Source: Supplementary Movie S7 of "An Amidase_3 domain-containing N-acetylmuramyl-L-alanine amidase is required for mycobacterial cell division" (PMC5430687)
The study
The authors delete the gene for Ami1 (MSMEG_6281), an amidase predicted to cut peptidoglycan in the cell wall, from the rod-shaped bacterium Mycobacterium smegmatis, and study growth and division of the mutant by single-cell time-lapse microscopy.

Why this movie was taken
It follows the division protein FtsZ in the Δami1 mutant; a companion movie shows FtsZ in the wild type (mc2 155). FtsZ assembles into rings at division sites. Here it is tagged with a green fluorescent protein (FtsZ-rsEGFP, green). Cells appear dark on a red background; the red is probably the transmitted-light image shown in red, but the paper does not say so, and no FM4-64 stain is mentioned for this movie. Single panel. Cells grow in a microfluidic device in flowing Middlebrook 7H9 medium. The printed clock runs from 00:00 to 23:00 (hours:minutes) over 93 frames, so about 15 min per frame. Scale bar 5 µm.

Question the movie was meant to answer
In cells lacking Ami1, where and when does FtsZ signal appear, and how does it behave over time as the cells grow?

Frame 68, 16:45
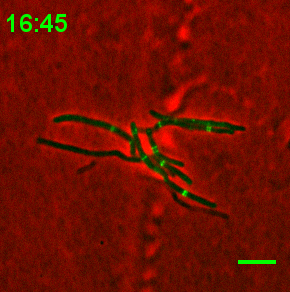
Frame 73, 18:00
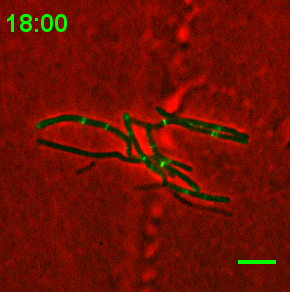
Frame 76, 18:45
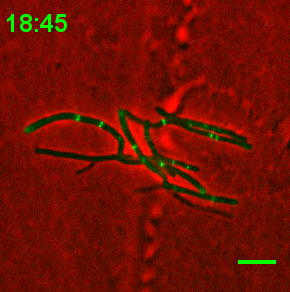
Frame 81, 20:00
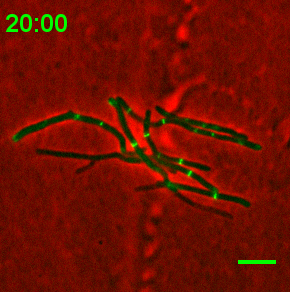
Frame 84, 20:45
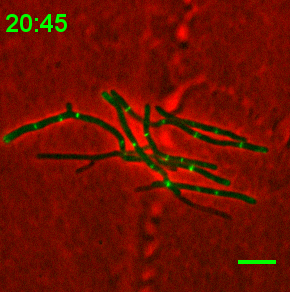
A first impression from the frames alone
One FtsZ ring becomes a lasting doublet whose gap widens, and the wall later opens at about the same place. Seen: a single bright band at 16:15 resolves into two by 16:45 to 17:00, about 0.5 µm apart (my rough estimates from the close-ups). The gap is about 0.7 µm at 18:45 to 19:00 and about 1.2 µm at 19:30, when both bands are weaker. By 21:30 this rod notches at about the same position along its length, and by 22:00 two offset ends protrude there. The notes record only a lasting close pair. The wild-type pairs described in the notes resolve to one band; this pair holds for about three hours and moves apart. Inference: FtsZ may split to both sides of a new septum, with the two bands carried apart as wall is added between them. That would differ from the usual sequence here, in which one ring compacts to a spot and vanishes. Alternatives are two unrelated rings trading subunits, or FtsZ from the overlapping upper rod, although a clear gap separates the two rods from about 18:00.

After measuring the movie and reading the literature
Paired division rings spread, then one central band
In one mutant mycobacterial rod, a single band of the division protein FtsZ became two bands that drifted about 1.3 µm apart over three hours, then gave way to one central spot where the cell later broke open; in the other pairs followed, normal cells included, no such central spot was seen.

What could not be tested comes first: there is no membrane, wall or DNA label in this movie, frames are 15 minutes apart, and the main event is one rod.

The observation holds. In the lower of two outer rods of a Δami1 colony, one FtsZ band at frames 64-67 becomes two. They sit about 0.4-0.5 µm apart until frame 73, then spread to about 1.3 µm by 79. So the gap widens in two phases, not steadily. Both bands belong to the lower rod; drift is small and no frames repeat.

The first reader stopped one step early. At frame 80 a third band appears between the two, at 81 only a central spot remains, and at 82 it is gone. Measured from the left-hand new ring, the spot lies at 2.24 µm and the wall bulge of frames 87-88 at 2.30-2.37 µm; the flanking bands were at 1.64 and 2.96 µm. The cell opens where FtsZ last stood.

The proposed mechanism, new wall carrying the bands apart, is not supported. During the spread the outer band keeps its distance from a landmark ring while the inner band moves towards it at 0.47 ± 0.13 µm/h. Two measurements, one without a hand-drawn centre line, agree, though they share one landmark. Earlier both bands moved outward together while the gap was flat. A compact spot between the bands also argues against a finished septum there.

How common is this? I followed five other pairs. Two of two wild-type pairs and one mutant pair ended on one of their own bands; an early mutant cell's pair became one spot, whose place I did not register; a branch pair faded. None showed a central third band. Clear widening was seen in 2 of 6 pairs, including one wild-type pair. Widening is therefore not special to the mutant, while the central band is a single case and cannot be tied to loss of Ami1.

The source paper reports two rings coalescing in wild type and says this coordination did not occur in the mutant. Figures 4, 5 and S7 do not describe this rod. Pairs ending as one band in mutant cells (this rod, the early cell, the lower rod) qualify that sentence modestly. Elsewhere, FtsZ leaving a ring goes to future division sites, in B. subtilis noc mutants and pneumococcus.

Seen: spread, central spot, opening there. Inferred: FtsZ relocation feeding the spot. Signal falls during the change, so an independent central ring remains a real rival.

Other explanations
1. Septum between the bands, new wall carries them apart (first reader): for - lasting, widening pair; against - central spot at 80-81, and inner band moving towards the base while the outer stays still. About 10%.
2. Two rings fail and a third assembles independently at the middle: fits all images; the central band is absent in the other 5 pairs, which makes a separate event more credible. 15-min sampling cannot exclude it. About 20%.
3. Bands mark the edges of a widening DNA-free gap: compatible with the best explanation; no DNA label, untested.
4. FtsZ leaving for the next division sites (as in B. subtilis noc, pneumococcus): bands fade about 0.65 µm from the middle and no track joins them to the next rings at -2.2 and +4 µm. About 5%.
5. Artefact or overlap with the upper rod: visible gap, many consecutive frames, low drift. About 2%.

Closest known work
Nearest, opened: PMC5430687 (source). Same: two FtsZ bands become one before division. Differs: reported for wild type and said not to occur in the mutant. Left as new: one mutant rod whose pair spreads and is replaced by a band between them.
PMC7858058 (opened, passages): B. subtilis noc, FtsZ splits from a ring and migrates to the next site; here the bands stay within 1 µm and division is back at the middle.
PMC6386697 (opened, passages): S. pneumoniae FtsZ rings move out with MapZ and become the next division sites; here they vanish.
PMC7968930 and PMC7118173 (opened, passages): actinobacterial FtsZ regulators; no spreading pair in the passages returned.
PMC7064781 (not opened; abstract): Ami1 dispensable for division in M. tuberculosis in vitro.

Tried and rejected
Septum-and-wall account. Other-rod origin. Duplicates and drift. Migration to next sites. My own first reading, that the full sequence is the ordinary one, was narrowed: the other pairs ended on one of their bands or faded. Notch from axis brightness or width failed; edge bulge works only at 87-88. Out-of-focus wild-type frames (22, 23, 34, 40, 47) ignored. Line profiles in checks have arbitrary zeros except for the test rod and wild-type lines, where one fixed line was used for all frames. Nine searches returned no paper on spreading FtsZ pairs in mycobacteria in titles or abstracts.

